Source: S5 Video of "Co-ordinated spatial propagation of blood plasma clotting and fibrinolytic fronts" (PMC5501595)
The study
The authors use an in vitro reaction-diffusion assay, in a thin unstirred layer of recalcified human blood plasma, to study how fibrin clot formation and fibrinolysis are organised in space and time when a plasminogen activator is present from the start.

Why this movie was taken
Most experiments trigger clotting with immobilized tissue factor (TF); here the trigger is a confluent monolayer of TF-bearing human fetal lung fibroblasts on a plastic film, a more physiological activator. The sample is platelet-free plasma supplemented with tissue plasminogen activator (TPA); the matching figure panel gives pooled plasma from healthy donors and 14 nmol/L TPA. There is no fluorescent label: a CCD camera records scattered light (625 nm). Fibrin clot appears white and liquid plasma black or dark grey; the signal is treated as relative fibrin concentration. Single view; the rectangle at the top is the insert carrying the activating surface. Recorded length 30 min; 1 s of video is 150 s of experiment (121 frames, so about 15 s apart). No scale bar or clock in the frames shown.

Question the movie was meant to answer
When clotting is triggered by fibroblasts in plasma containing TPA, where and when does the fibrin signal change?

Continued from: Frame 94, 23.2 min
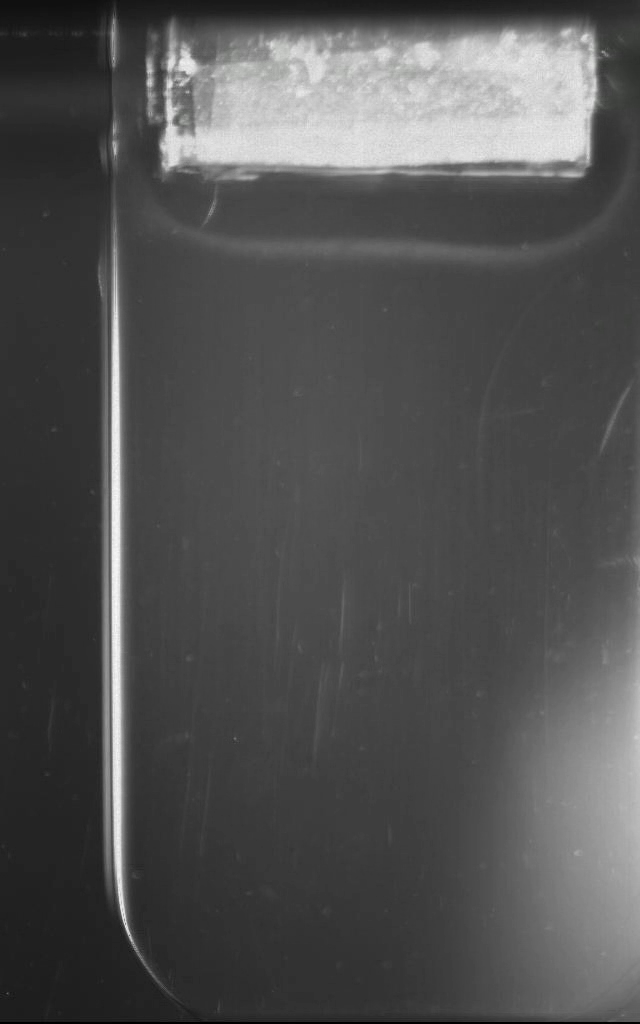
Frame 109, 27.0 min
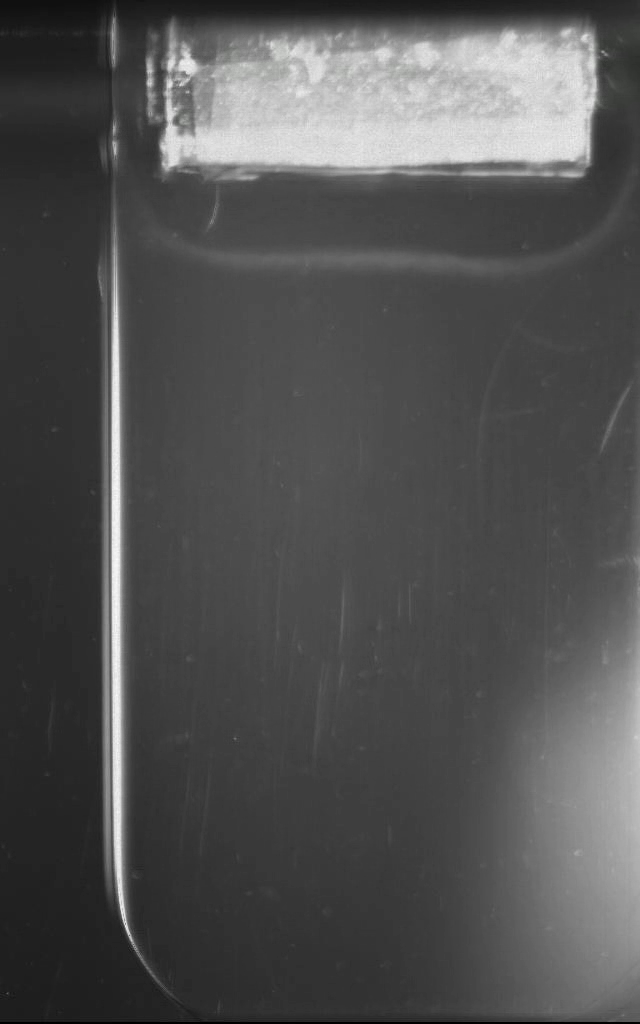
Clotting and lysis remain coupled, so fibrin still travels outward as a thin band after 27 minutes. Both margins advance at about the average pace of the movie so far, with little change in width. The fading noted at 23.2 min has not clearly continued facing the middle of the monolayer, though the band stays weak round the corners. Thrombin production at the front is therefore probably still being renewed, perhaps through factor XI feedback or IXa, rather than running down.

Ahead of the band, a new faint arc of scattering appears from about 26 min in the plasma beyond one end of the monolayer and is distinct by 27.0 min. It curves round the site where the isolated patch brightened and faded in the first 14 min. It is probably fibrin forming at the rim of that earlier clot, but nothing was visible there for more than ten minutes, so the link is inferred.

The thread near the corner hangs straighter as the lysis front leaves it behind, consistent with liquid around it. A speck that the band has passed over, probably the one described earlier, stays put in the cleared zone, so it may be stuck to the chamber wall; its earlier immobility was weak evidence of gel, although it still marks the band's progress.

No fibrin returns beside the fibroblasts.

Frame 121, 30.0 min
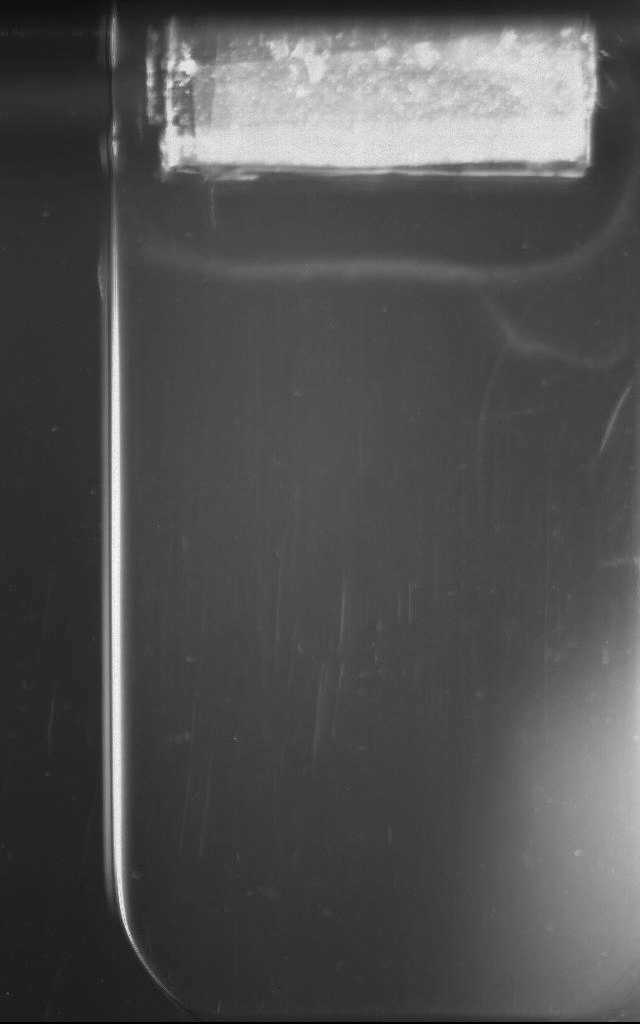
Fibrin now also forms ahead of the main band, while clotting and lysis keep carrying that band steadily away from the fibroblasts. The faint arc in the plasma beyond one end of the monolayer brightens severalfold, lengthens at both ends, grows an arm toward the band from about 28 min and nearly joins it by 30.0 min.

The arc also moves outward as it sharpens, away from the site of the early isolated patch and at roughly the main band's pace, so it is new fibrin rather than a fixed mark. It probably represents a second clot whose centre has lysed and whose rim still spreads, a copy of the main band around a different starting point. What seeded it is not shown: procoagulant microparticles, contact activation or a stray particle are possible. In this kind of assay, isolated clots away from the activator arise in many patient plasmas and occasionally in a healthy donor's (PMC3909194). Thrombin generation is therefore no longer confined to the cell-triggered front. No lysis of the arc itself is evident yet.

Nearer the cells, the thread swings until it hangs straight, as expected in fluid, and no fibrin returns despite the nearby tissue factor. Under these conditions, fibrin is a transient travelling band: it starts at the fibroblasts and is cleared from that side first.

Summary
The fibroblasts' tissue factor starts thrombin production, and thrombin turns fibrinogen into light-scattering fibrin. That fibrin then promotes its own digestion, because TPA and plasminogen meet on it and form plasmin. The plasma was liquid at 0 min. A tentative fibrin rim appeared at the monolayer by 1.0 min and grew into a continuous layer by 4.8 min. From about 6–7 min, fibrin nearest the cells dimmed; by 8.0 min a dark gap separated most of the clot from the monolayer. Lysis outpaced new clotting until about 16 min, narrowing and weakening the band. After that the two fronts advanced almost together, so fibrin persisted as a thin travelling band, weaker round the corners. The band was still moving outward at 30.0 min, and the cleared zone never visibly reclotted. A second focus also acted away from the cells: a faint patch, probably fibrin, brightened from 1.5–2 min, peaked at 5–6 min and faded by about 14 min. From about 26 min an arc of fibrin appeared around that site. Plasmin action is inferred from the clearing, the added TPA and the mobility of a fleck and a thread in the cleared zone; the fleck was held in the gel from 5.0 to about 13 min, then released.

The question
The movie answers where and when clearly, but the mechanism only partly. Fibrin signal rises first at the fibroblasts (tentative at 1.0 min, clear by 2.8–4.8 min) and spreads outward. It falls first on the same side, from about 6–7 min, while the outer edge still advances. The 10.0 min frame shows the detached band; those at 19.5 and 30.0 min show it successively farther out, with near-plasma darkness behind. Any one place along its path therefore gains fibrin and then loses it. Signal also changes at one site away from the cells. This movie alone does not prove that TPA causes the loss. In the study's TPA-free S1 Video the clot keeps its fibrin beside the surface for the whole 30 min, which supports that reading, but its plasma and trigger differ. Plasmin and thrombin are not measured. One sample without a scale bar gives neither variability nor absolute speeds.

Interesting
1. The band's outer edge advances at nearly constant speed from 10 to 30 min, after a faster start in the first 5–8 min. Simple diffusion from the cells would keep slowing. In TPA-free plasma, thrombin in this type of assay spreads as a self-sustaining wave through factor XI feedback, with long-lived IXa also contributing (PMC12758956). The same may happen here; I am fairly confident in the pace, less in the cause. Factor XI-deficient plasma or a thrombin substrate would test it.

2. The late arc curves round the site of the early patch and moves outward at about the band's pace. It is probably the rim of a second clot whose centre has lysed. The study's S3 and S6 Videos, also with TPA, show isolated spots in the plasma that grow into rings, which supports this. The weak point is that nothing was visible between about 14 and 26 min, so the arc could be a fresh clot. A contact-pathway inhibitor, a cell-free insert and longer recording would help.

3. The cleared zone stays fibrin-free beside persistent tissue factor. Fibrinogen may be exhausted, thrombin may have declined, or plasmin may prevent regrowth. The absence is clear, the cause unknown. Adding labelled fibrinogen, thrombin or a plasmin inhibitor locally after clearance would separate these.

